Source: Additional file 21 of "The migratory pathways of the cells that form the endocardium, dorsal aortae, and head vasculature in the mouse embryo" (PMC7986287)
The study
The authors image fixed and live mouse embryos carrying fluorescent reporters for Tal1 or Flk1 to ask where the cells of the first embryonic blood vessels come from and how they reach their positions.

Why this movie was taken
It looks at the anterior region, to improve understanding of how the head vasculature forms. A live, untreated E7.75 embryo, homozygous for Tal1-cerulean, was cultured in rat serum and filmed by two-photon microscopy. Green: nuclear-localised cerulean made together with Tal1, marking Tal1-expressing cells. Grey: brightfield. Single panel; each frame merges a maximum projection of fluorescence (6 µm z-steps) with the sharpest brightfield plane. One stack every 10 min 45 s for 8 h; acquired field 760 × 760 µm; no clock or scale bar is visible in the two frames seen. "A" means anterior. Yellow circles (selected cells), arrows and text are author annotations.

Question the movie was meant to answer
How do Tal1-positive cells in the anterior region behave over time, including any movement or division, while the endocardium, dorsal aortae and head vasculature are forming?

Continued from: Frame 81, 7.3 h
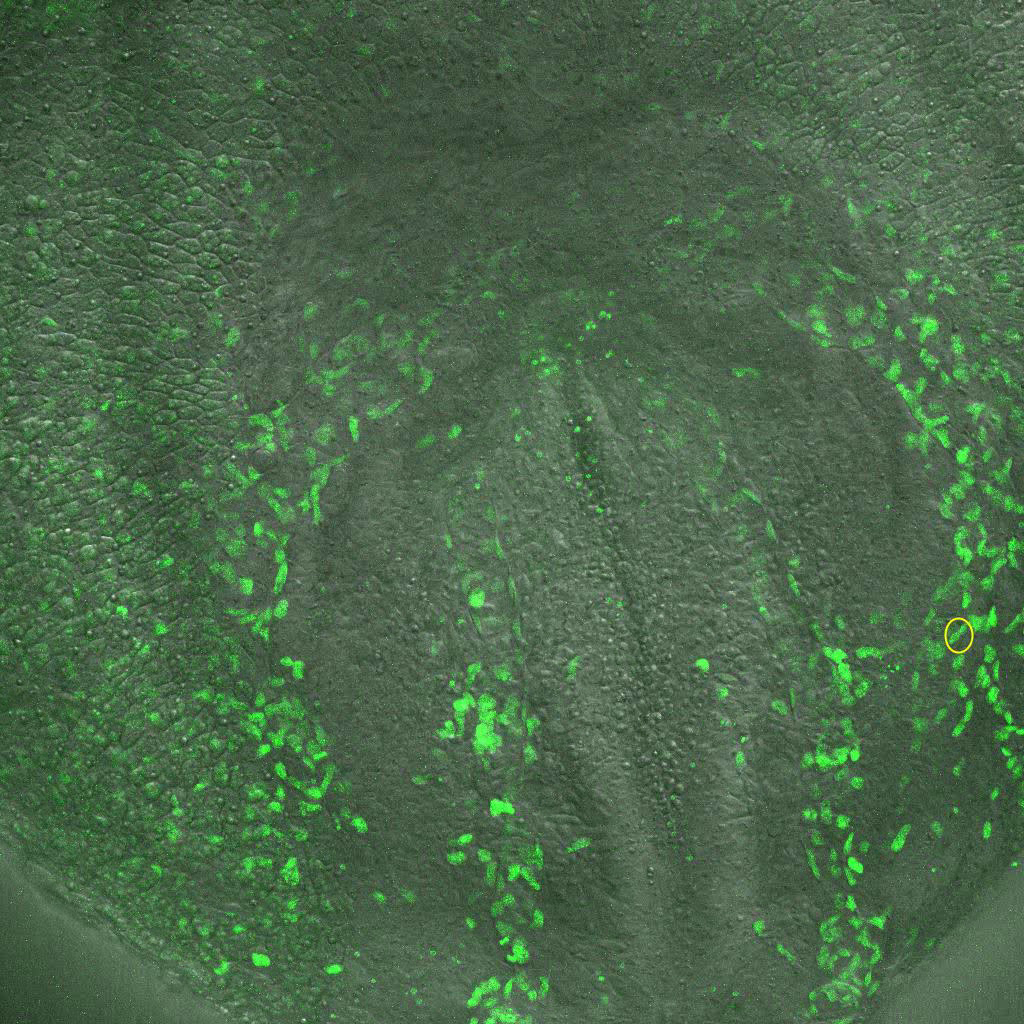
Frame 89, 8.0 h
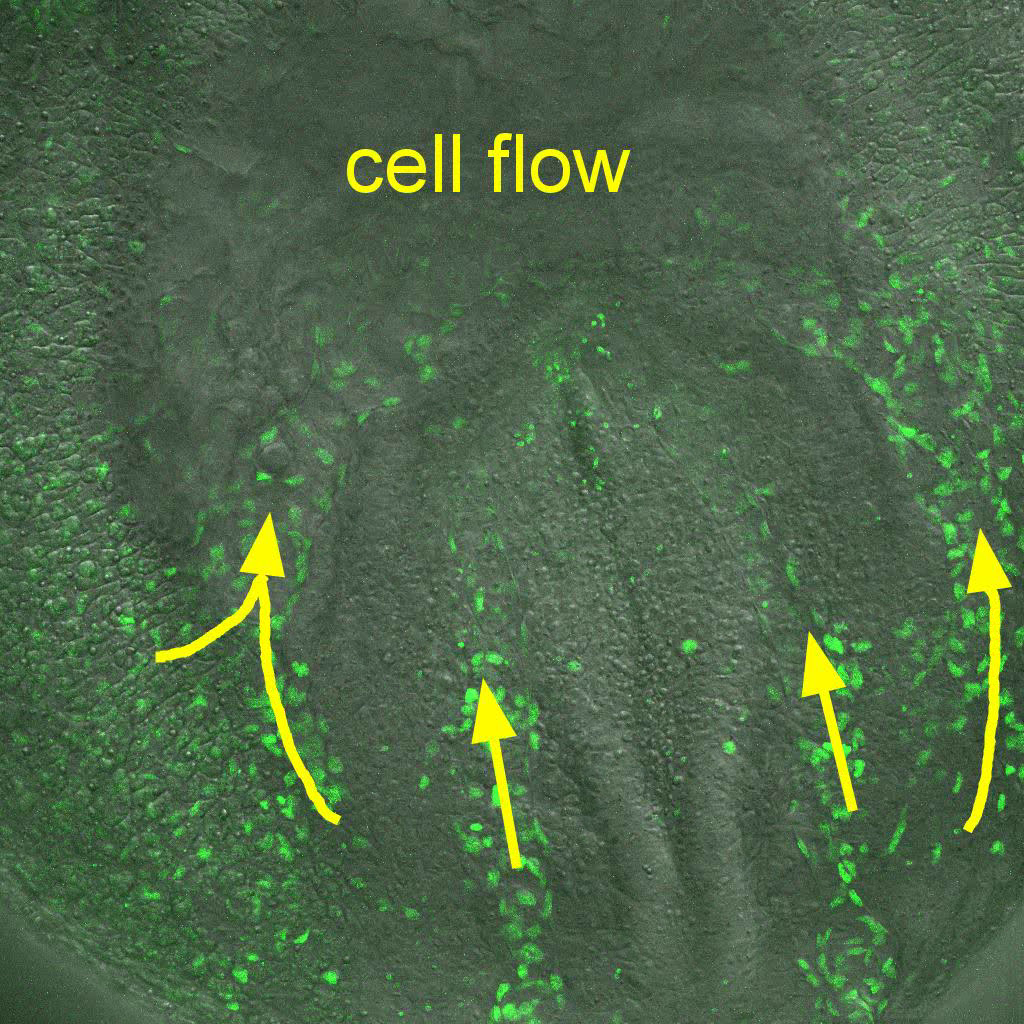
The Tal1-positive cells are now mostly held within their bands while the bands keep remodelling. The last tracked daughter stays against the outer-band nuclei while it is followed, supporting incorporation. At the inner bands' distal ends the rings persist, one about 50 µm across, as expected if angioblasts surround a widening vessel or a cord seen end-on where it turns around the distal tip, though a lumen remains unproven.

The authors' arrows summarise a flow of cells along both inner and outer bands toward the anterior arch, the prospective endocardium and head, with a lateral stream from the yolk-sac side joining one outer band. Over these 40 minutes the evidence for this flow is modest: the bright midline cell moves about 14 µm anteriorly, but inner-band nuclei only about 5 µm, much as the surrounding tissue does, so passive movement probably contributes. Beside one outer band, smooth tissue replaces the cobblestone surface cells, through reshaping or because a different brightfield plane is sharpest.

Fluorescence has declined gradually throughout the movie, with a further drop in the last frame. The signal outside the embryo has also fallen greatly since the start, so this does not show cells switching off Tal1.

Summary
Tal1-positive angioblasts, the early endothelial progenitors, build vessel territories on both sides of the embryo by moving, dividing and joining cords. At 0 h they already form broad bilateral bands beside a nearly empty midline, joined across it by an anterior arch. In labelled fixed E8 embryos of the same study the arch is endocardium and the inner bands are dorsal aortae. By 1.8 h, two isolated midline cells travel toward the arch faster than the tissue around them, and at about 1.4 h a progenitor lying between the inner and outer bands divides. By 4.0 h its inner daughter is aligned with the inner band, and by about 5 h the outer one reaches the outer band. A second division near 5 h repeats this split by 7.3 h. Meanwhile the inner bands lengthen and thin as the embryo extends, while their distal ends form knots and then rings of nuclei (from about 3.5 h on one side, 6.5 h on the other). The outer bands loosen into chains around cell-poor spaces, probably an early plexus. The midline cells are lost among small spots, and one nucleus fragments near 7 h. Isolated cells also appear between the inner bands near the distal tip from about 2 h, and at least one divides, at about 6.4 h. Much of the shared movement is tissue reshaping. Nuclear label cannot prove lumens or final vessel identity.

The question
The movie answers partly. Some anterior Tal1-positive cells migrate individually (0–1.8 h, two midline cells outpacing the tissue), divide while outside the bands (about 1.4, 4.9 and 6.4 h), and settle in inner and outer bands (4.0–7.3 h). The arrows at 8.0 h indicate the authors' view that cells flow along both bands toward the anterior arch. In the frames, band nuclei shift largely with the surrounding tissue, which does not separate crawling from transport. Band remodelling is clear. Comparison with the labelled E8 embryo suggests inner bands become aortae and the arch with its limbs endocardium, but the movie does not follow cells to that fate, and which become head vessels is not shown. New Tal1 expression also cannot be excluded as a source, because most cells are untracked, some faint ones appear without a track, and the projection merges depths.

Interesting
First, both tracked divisions between the bands sent one daughter inward and one outward. Intermediate progenitors might therefore supply two vessels, probably aorta and endocardial crescent, without prior commitment. The dispersal is well supported, but two pairs could match by chance. Sparse clonal labelling with later vessel markers would test it.

Second, the midline cells end among small spots under the anterior arch, and spots later extend along the furrow. Misplaced angioblasts might be eliminated there, although spots lined the arch from the start, before these cells arrived, and may come from other cells. I am moderately confident of fragmentation and unsure of its cause. Live caspase or annexin V reporters with nuclear tracking, and caspase inhibition, would help.

Third, the distal ends of both inner bands become rings of nuclei. They may mark a widening aorta, or a cord seen end-on as it bends around the distal tip. The rings are clear, but their meaning is uncertain. Membrane-labelled endothelium with optical sections, PECAM1 and podocalyxin staining could reveal a lumen.

